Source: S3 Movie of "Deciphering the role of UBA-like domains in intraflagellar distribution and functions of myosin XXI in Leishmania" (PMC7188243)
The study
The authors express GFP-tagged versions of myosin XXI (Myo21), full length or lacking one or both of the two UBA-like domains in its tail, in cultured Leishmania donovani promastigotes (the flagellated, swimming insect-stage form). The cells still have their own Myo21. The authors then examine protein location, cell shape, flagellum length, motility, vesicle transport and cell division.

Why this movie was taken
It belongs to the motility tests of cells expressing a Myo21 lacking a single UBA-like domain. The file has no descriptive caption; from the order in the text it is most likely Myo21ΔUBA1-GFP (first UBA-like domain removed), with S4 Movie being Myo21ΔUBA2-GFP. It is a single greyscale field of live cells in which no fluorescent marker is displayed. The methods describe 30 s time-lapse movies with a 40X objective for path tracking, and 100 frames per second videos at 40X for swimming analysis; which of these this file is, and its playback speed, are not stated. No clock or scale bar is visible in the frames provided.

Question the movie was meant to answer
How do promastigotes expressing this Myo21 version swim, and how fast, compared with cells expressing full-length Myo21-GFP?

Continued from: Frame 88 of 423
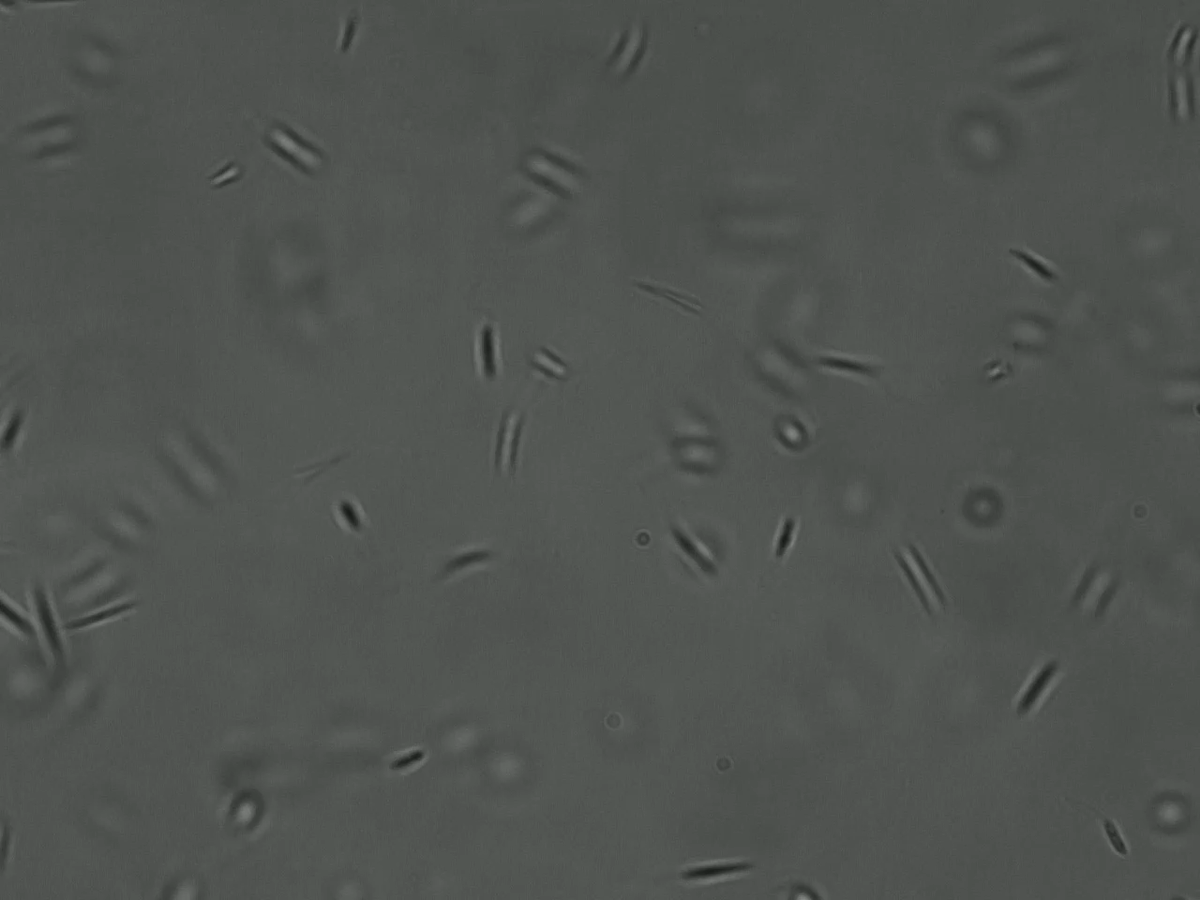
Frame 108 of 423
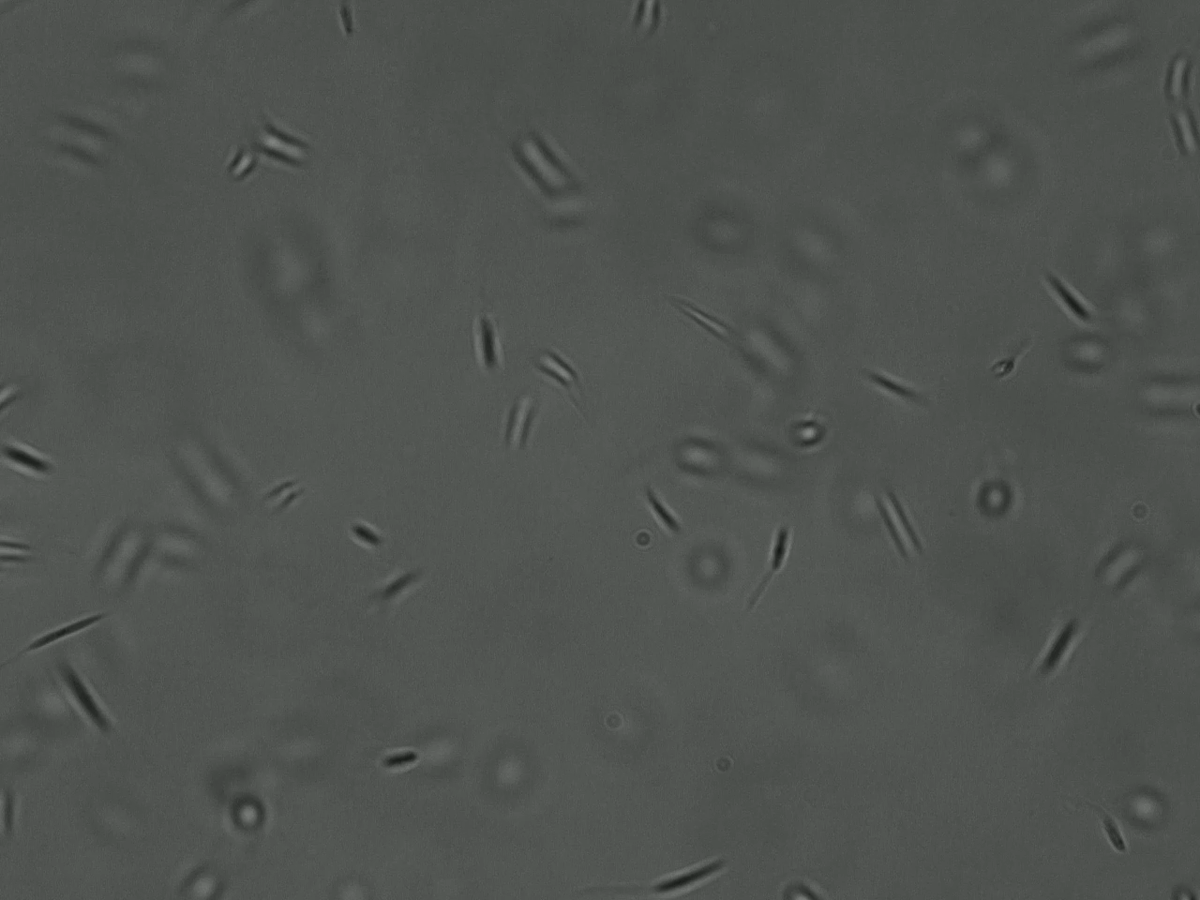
The three promastigotes that had met at the left edge now swim apart, each under its own flagellum, which confirms a chance encounter. The nearly level one draws away with its flagellum ahead, the steep one moves about a body length the opposite way, and the third leaves the field. Flagellum-first pulling also continues right of centre and at the lower edge, where a flagellum almost as long as its cell's body lies in the direction of travel. This again fits tip-to-base beating.

Turning and thrust remain separable. A cell at the left edge swings from steep through level to the opposite slope while gaining less than a body length, probably by a one-sided or base-to-tip beat. A cell right of centre barely advances despite its long flagellum, so visible flagellum length does not by itself predict progress; the beat, tethering or motion in depth may matter more. The short lower-left cell still gains almost nothing. None of this yet shows a defect specific to the truncated Myo21.

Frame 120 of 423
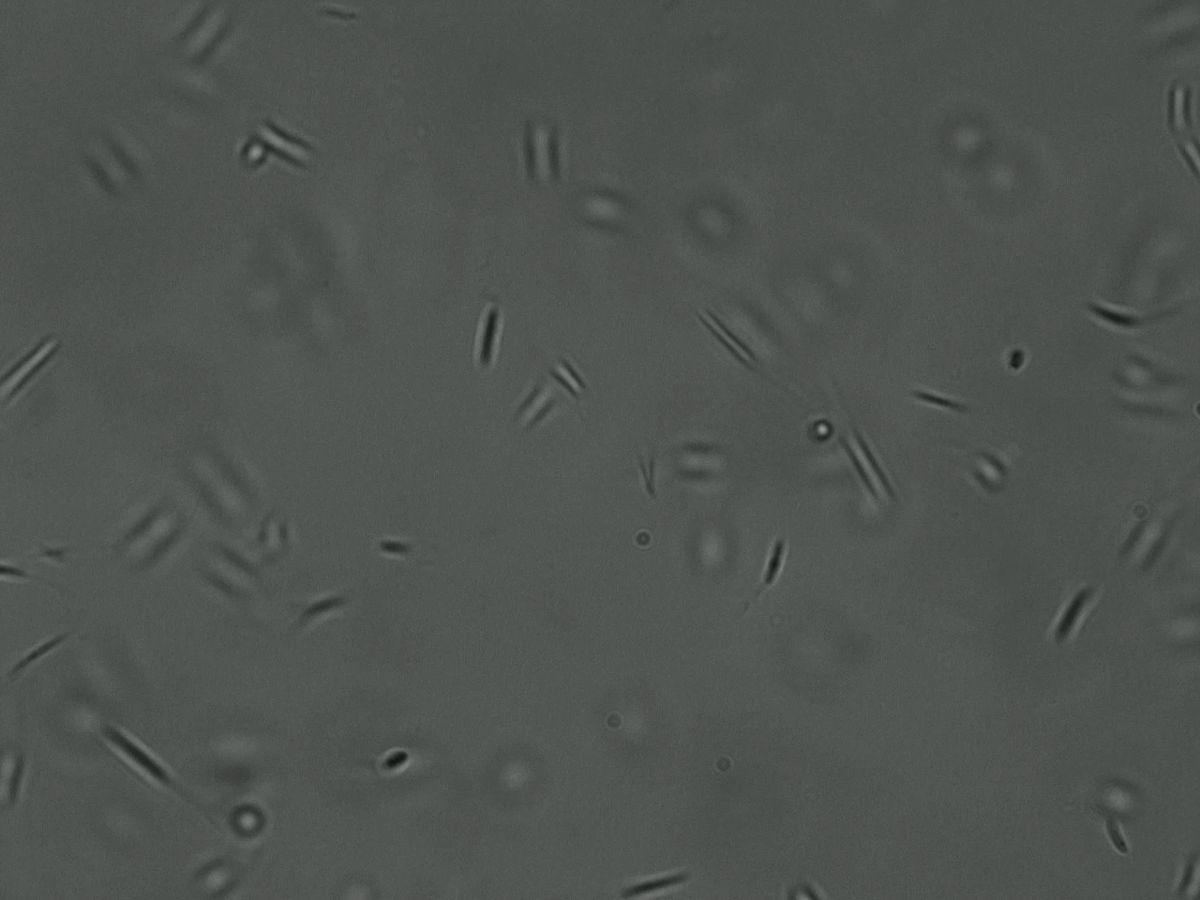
The promastigotes keep pulling themselves along individual headings, again in two closely spaced image changes after a held image. The long cell at the lower left travels about a body length, and its flagellum, now in view, lies straight ahead. Right of centre, a slender cell advances most of a body length in nearly the opposite direction behind a long leading flagellum. Opposed, flagellum-first paths again favour tip-to-base pulling over flow, although no wave is resolved.

Other cells mainly reorient. One near the right edge swings from steep to nearly level, and its flagellum becomes visible. Its smaller neighbour shrinks to a compact profile with little translation, most likely tipping end-on rather than rounding up. The flagellated cell right of centre and the short lower-left cell still barely travel, though the former's flagellum changes shape, which fits ineffective beating or tethering. Thrust and steering persist with the truncated Myo21, and nothing here suggests progressive loss of motility.

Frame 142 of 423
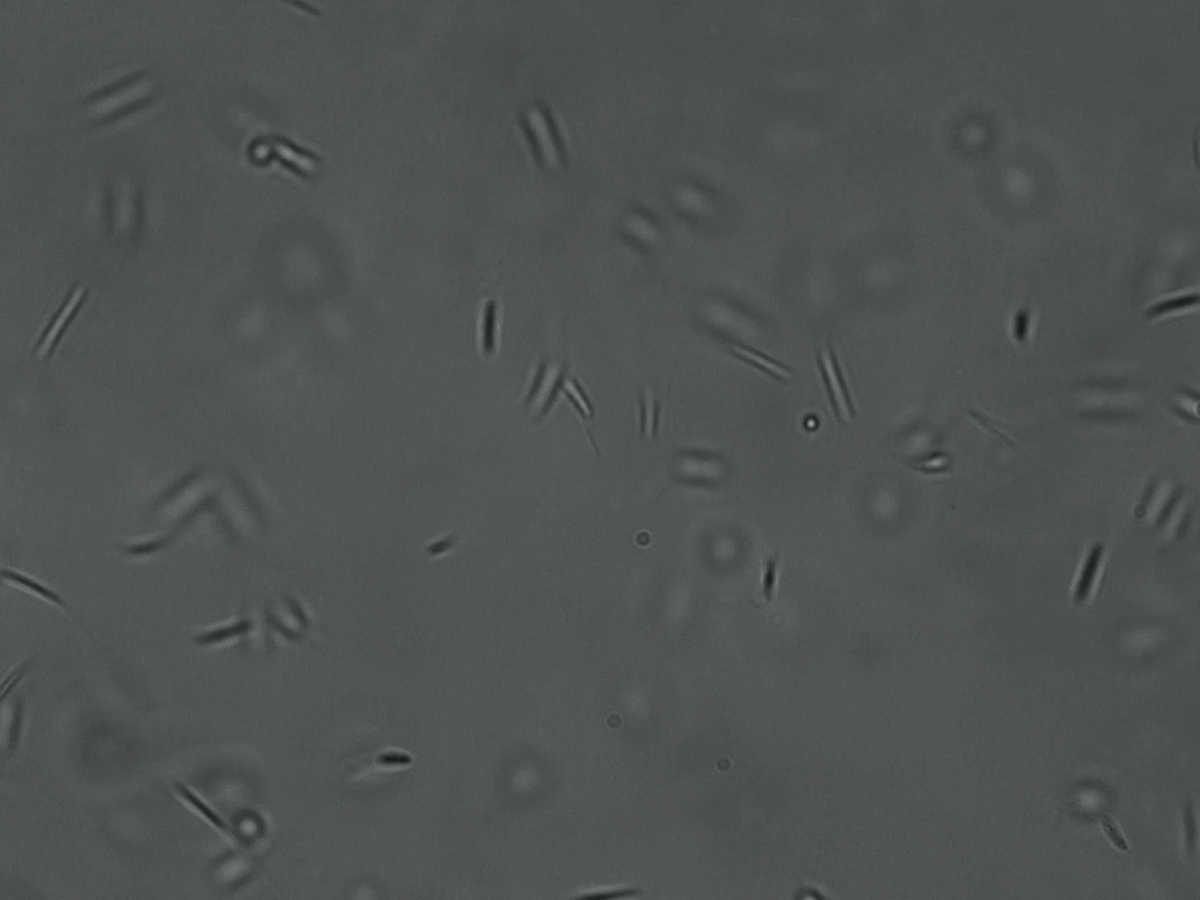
The promastigotes keep making headway along separate paths, with the swimmers gaining similar ground in each half of the interval, so thrust is sustained rather than sporadic. At the left edge, one cell swims into the field behind a long flagellum, while the long cell at the lower left pulls itself nearly a body length along the line of its own. Right of centre, the cell with the upward flagellum also advances about a body length, passing a round, end-on-looking profile that shifts only slightly, by drifting, turning or being stirred by the swimmer.

The compact cell on the right lengthens again, supporting tilt rather than rounding up. At the left, swimmers overlap and separate, most likely passing at different depths.

The short lower-left cell turns level without travelling. Faint lines at its flagellar end change place, which may be its flagellum beating, but a defocused profile overlaps the cell in these frames and blurs that evidence. Weak thrust or tethering could hold it back. Such cells coexist with good swimmers, so a construct-specific defect remains unproven.

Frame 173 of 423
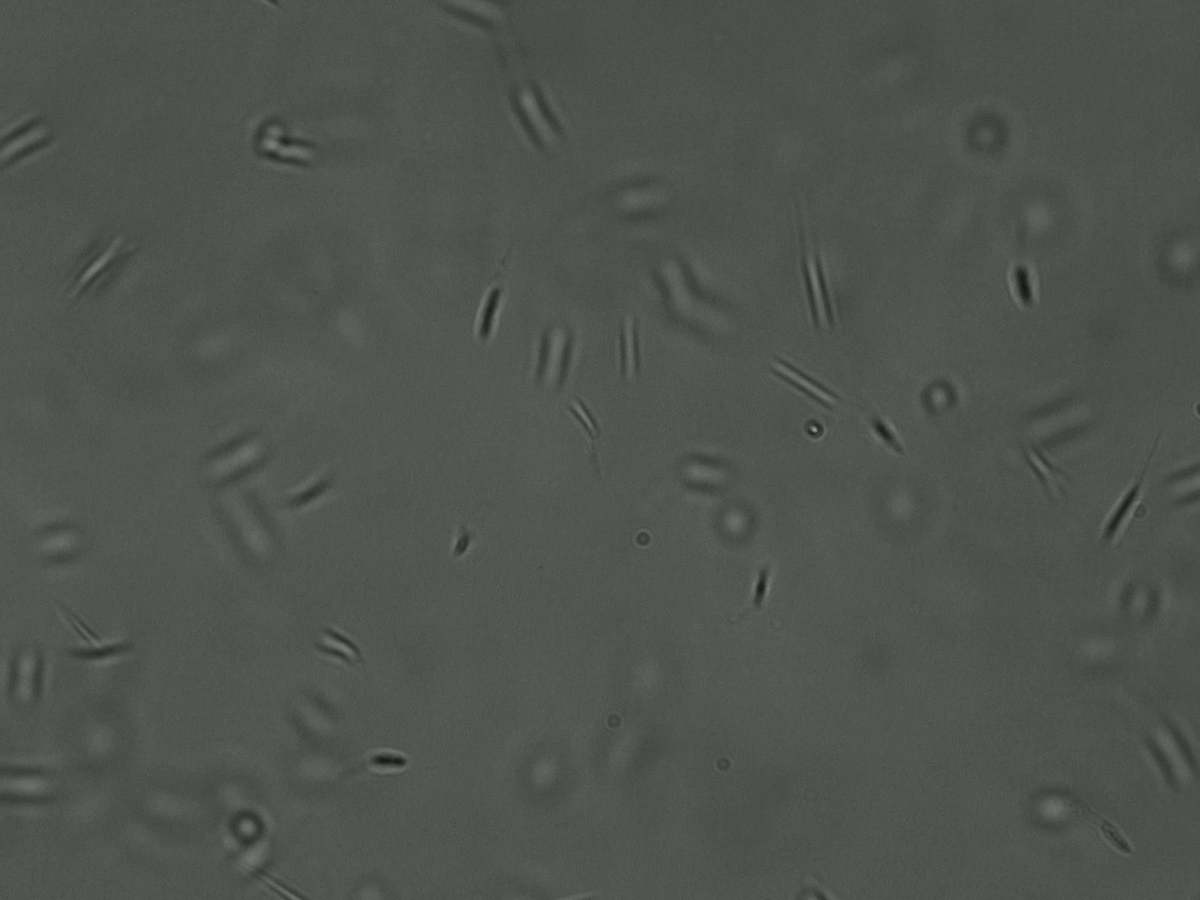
The swimming promastigotes keep generating thrust, and the clearest case is at the left. A slender cell passes across two defocused neighbours and emerges on their far side, travelling about three of its foreshortened lengths while they shift far less. It crosses without visibly stalling or carrying them along, so the three probably lie at different depths. The long cell at the left edge advances along the line of its flagellum as another swims toward it. At the right, two cells gain about a body length or more toward long leading flagella, again consistent with tip-to-base pulling.

The short lower-left cell instead rocks from level to oblique and back around a nearly fixed position. This reversible turning makes adhesion or a restrained body more plausible, though a weak, one-sided beat could look the same. Left of centre, another short cell pivots steeply with little travel, its flagellum coming into view. Poor progress thus need not mean a paralysed axoneme, nor a defect caused by truncated Myo21.

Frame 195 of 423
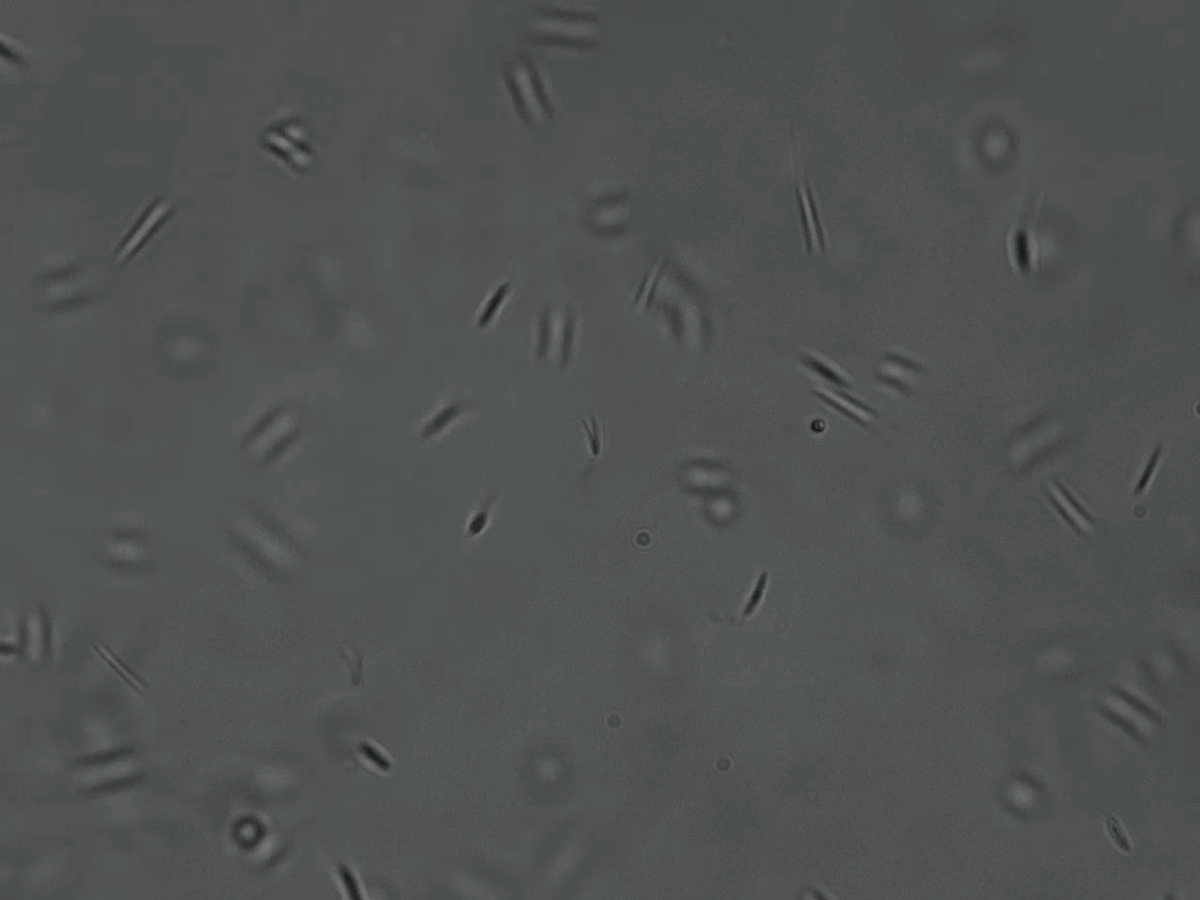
The swimming promastigotes sustain steady thrust. At left of centre, one short-looking cell pulls itself about three of its foreshortened lengths up and across in four similar steps, on a gently curving path with a flagellum glimpsed ahead. Right of centre, two cells pass in opposite directions without visibly stalling. The darker one travels nearly two lengths along its leading flagellum, while a round profile beside the pair, probably a cell seen end-on, keeps its place. At the left edge, another cell crosses a neighbour and is leaving the field. These passages again suggest separate depths, and opposed, flagellum-first travel fits tip-to-base beating.

The short lower-left cell stays level at first, then swings abruptly to oblique around almost the same spot. This burst-like turning fits an intermittent one-sided or base-to-tip beat, with or without tethering. Above it, a bent cell steepens, shortens and fades, probably tilting out of focus. Near-stationary cells, including the lower-right one, persist, so the population remains mixed without an overall decline in motility.

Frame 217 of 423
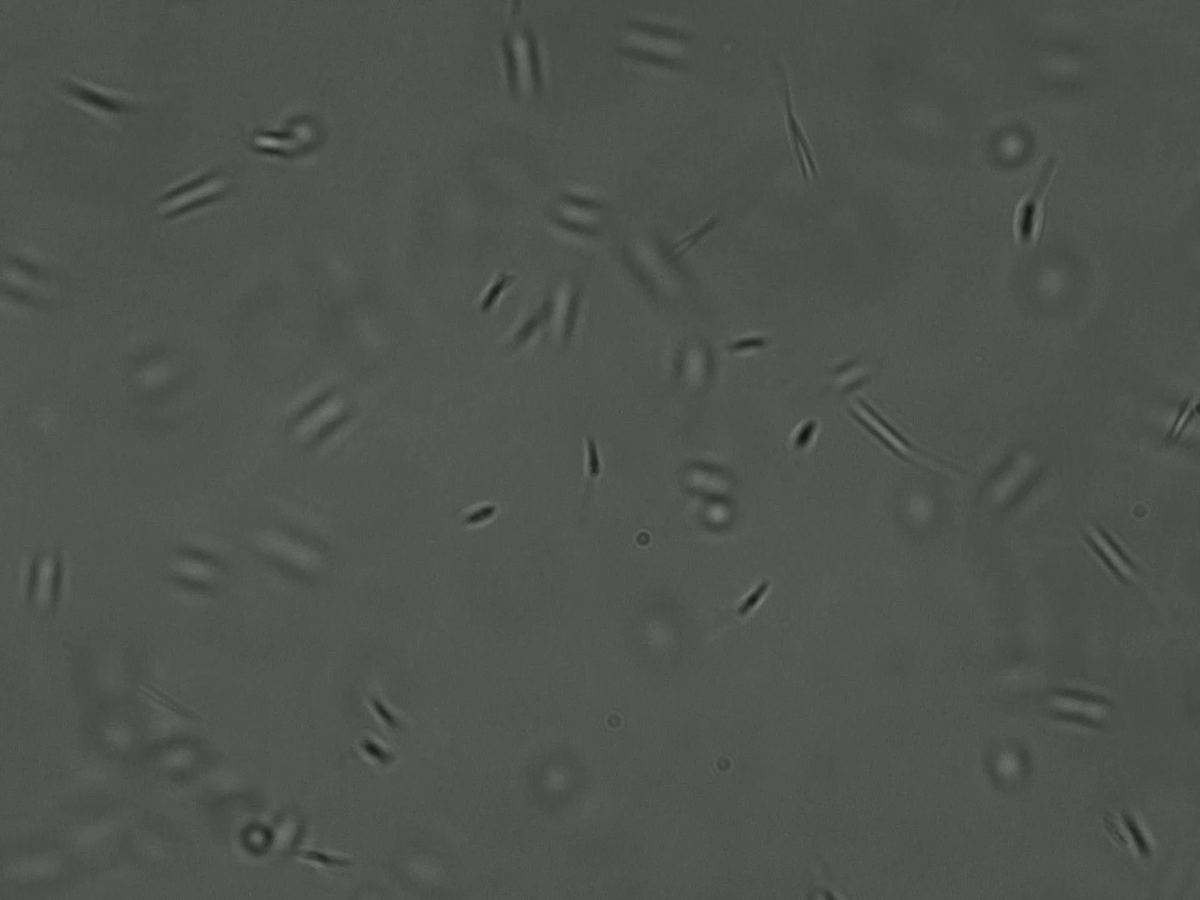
Two promastigotes turn through an end-on pose without travelling far. Left of centre, a flagellated cell shrinks to a round profile and then lengthens again at a new heading, so its long axis has swung through the depth of the medium. Asymmetric or base-to-tip beating could drive this, though no wave is resolved. Right of centre, the round profile beside the passing pair also lengthens into an elongated body and keeps turning, which confirms that it was a cell seen end-on.

The two cells that were passing beside it keep separating in opposite directions, each behind its leading flagellum, which fits continued tip-to-base pulling rather than flow. At the lower right, a swimmer enters from the edge and draws level with the near-stationary cell; at the lower left, a faint cell sharpens as it nears the short, barely moving one. Both pairs formed by approach, not division. Turning and thrust therefore persist with the truncated Myo21.

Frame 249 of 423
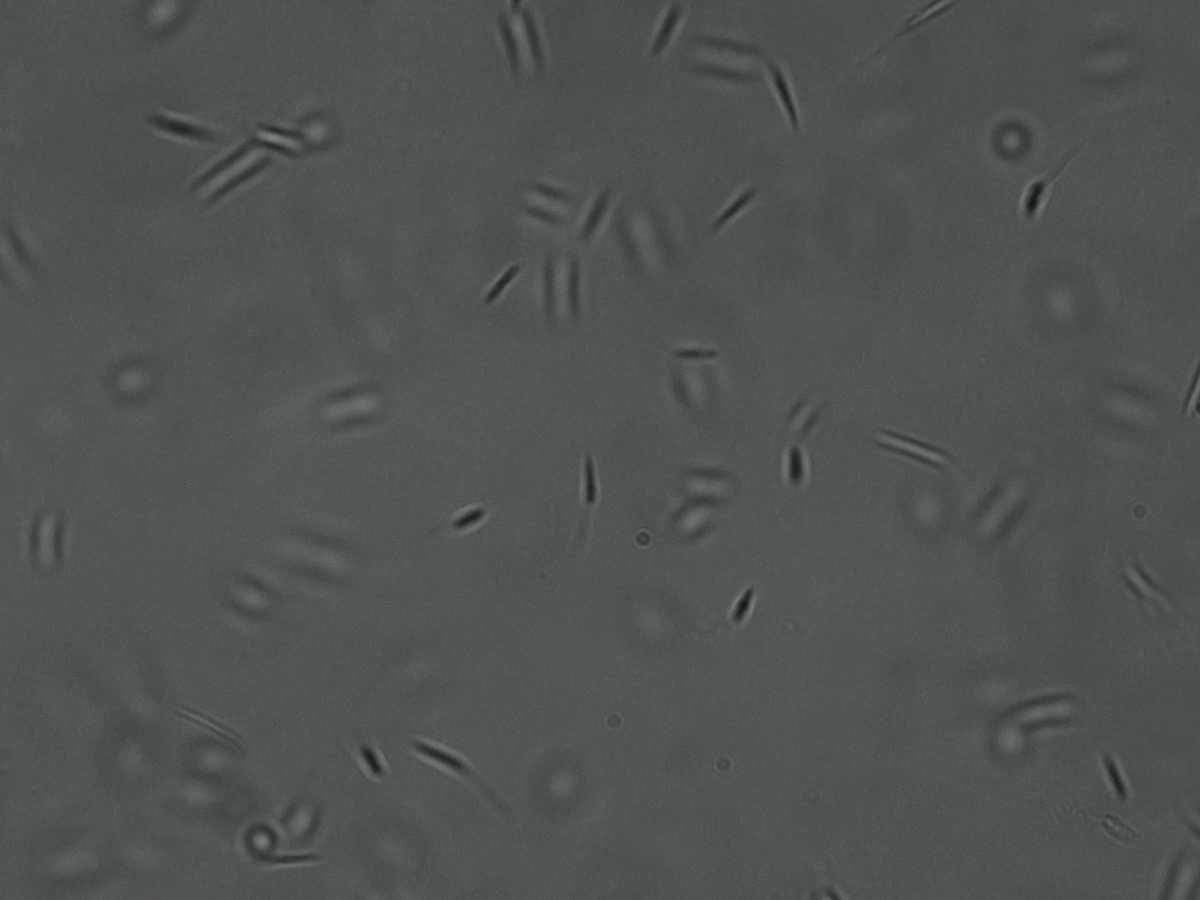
Both close pairs from the last note come apart through flagellar thrust, confirming chance encounters rather than division. At the lower left, the swimmer pulls away by more than a body length in small, sustained gains, and its long flagellum comes into view ahead of it. The short cell it passed steepens but stays almost in place. At the lower right, the other swimmer continues past the near-stationary cell. The cell left behind turns more level and shows a flagellum separate from its body, thrown into several tight bends that differ from image to image. Its axoneme is therefore probably active, although the direction of wave travel cannot be read, so its poor progress fits an ineffective or reorienting beat, or a tethered body.

Elsewhere, swimmers above and right of centre advance toward their leading flagella in different directions, again consistent with tip-to-base beating. Below centre, a short cell's flagellum bends but its body barely travels. The truncated Myo21 therefore coexists with effective swimming, and passing neighbours neither stall swimmers nor mobilise weak ones.

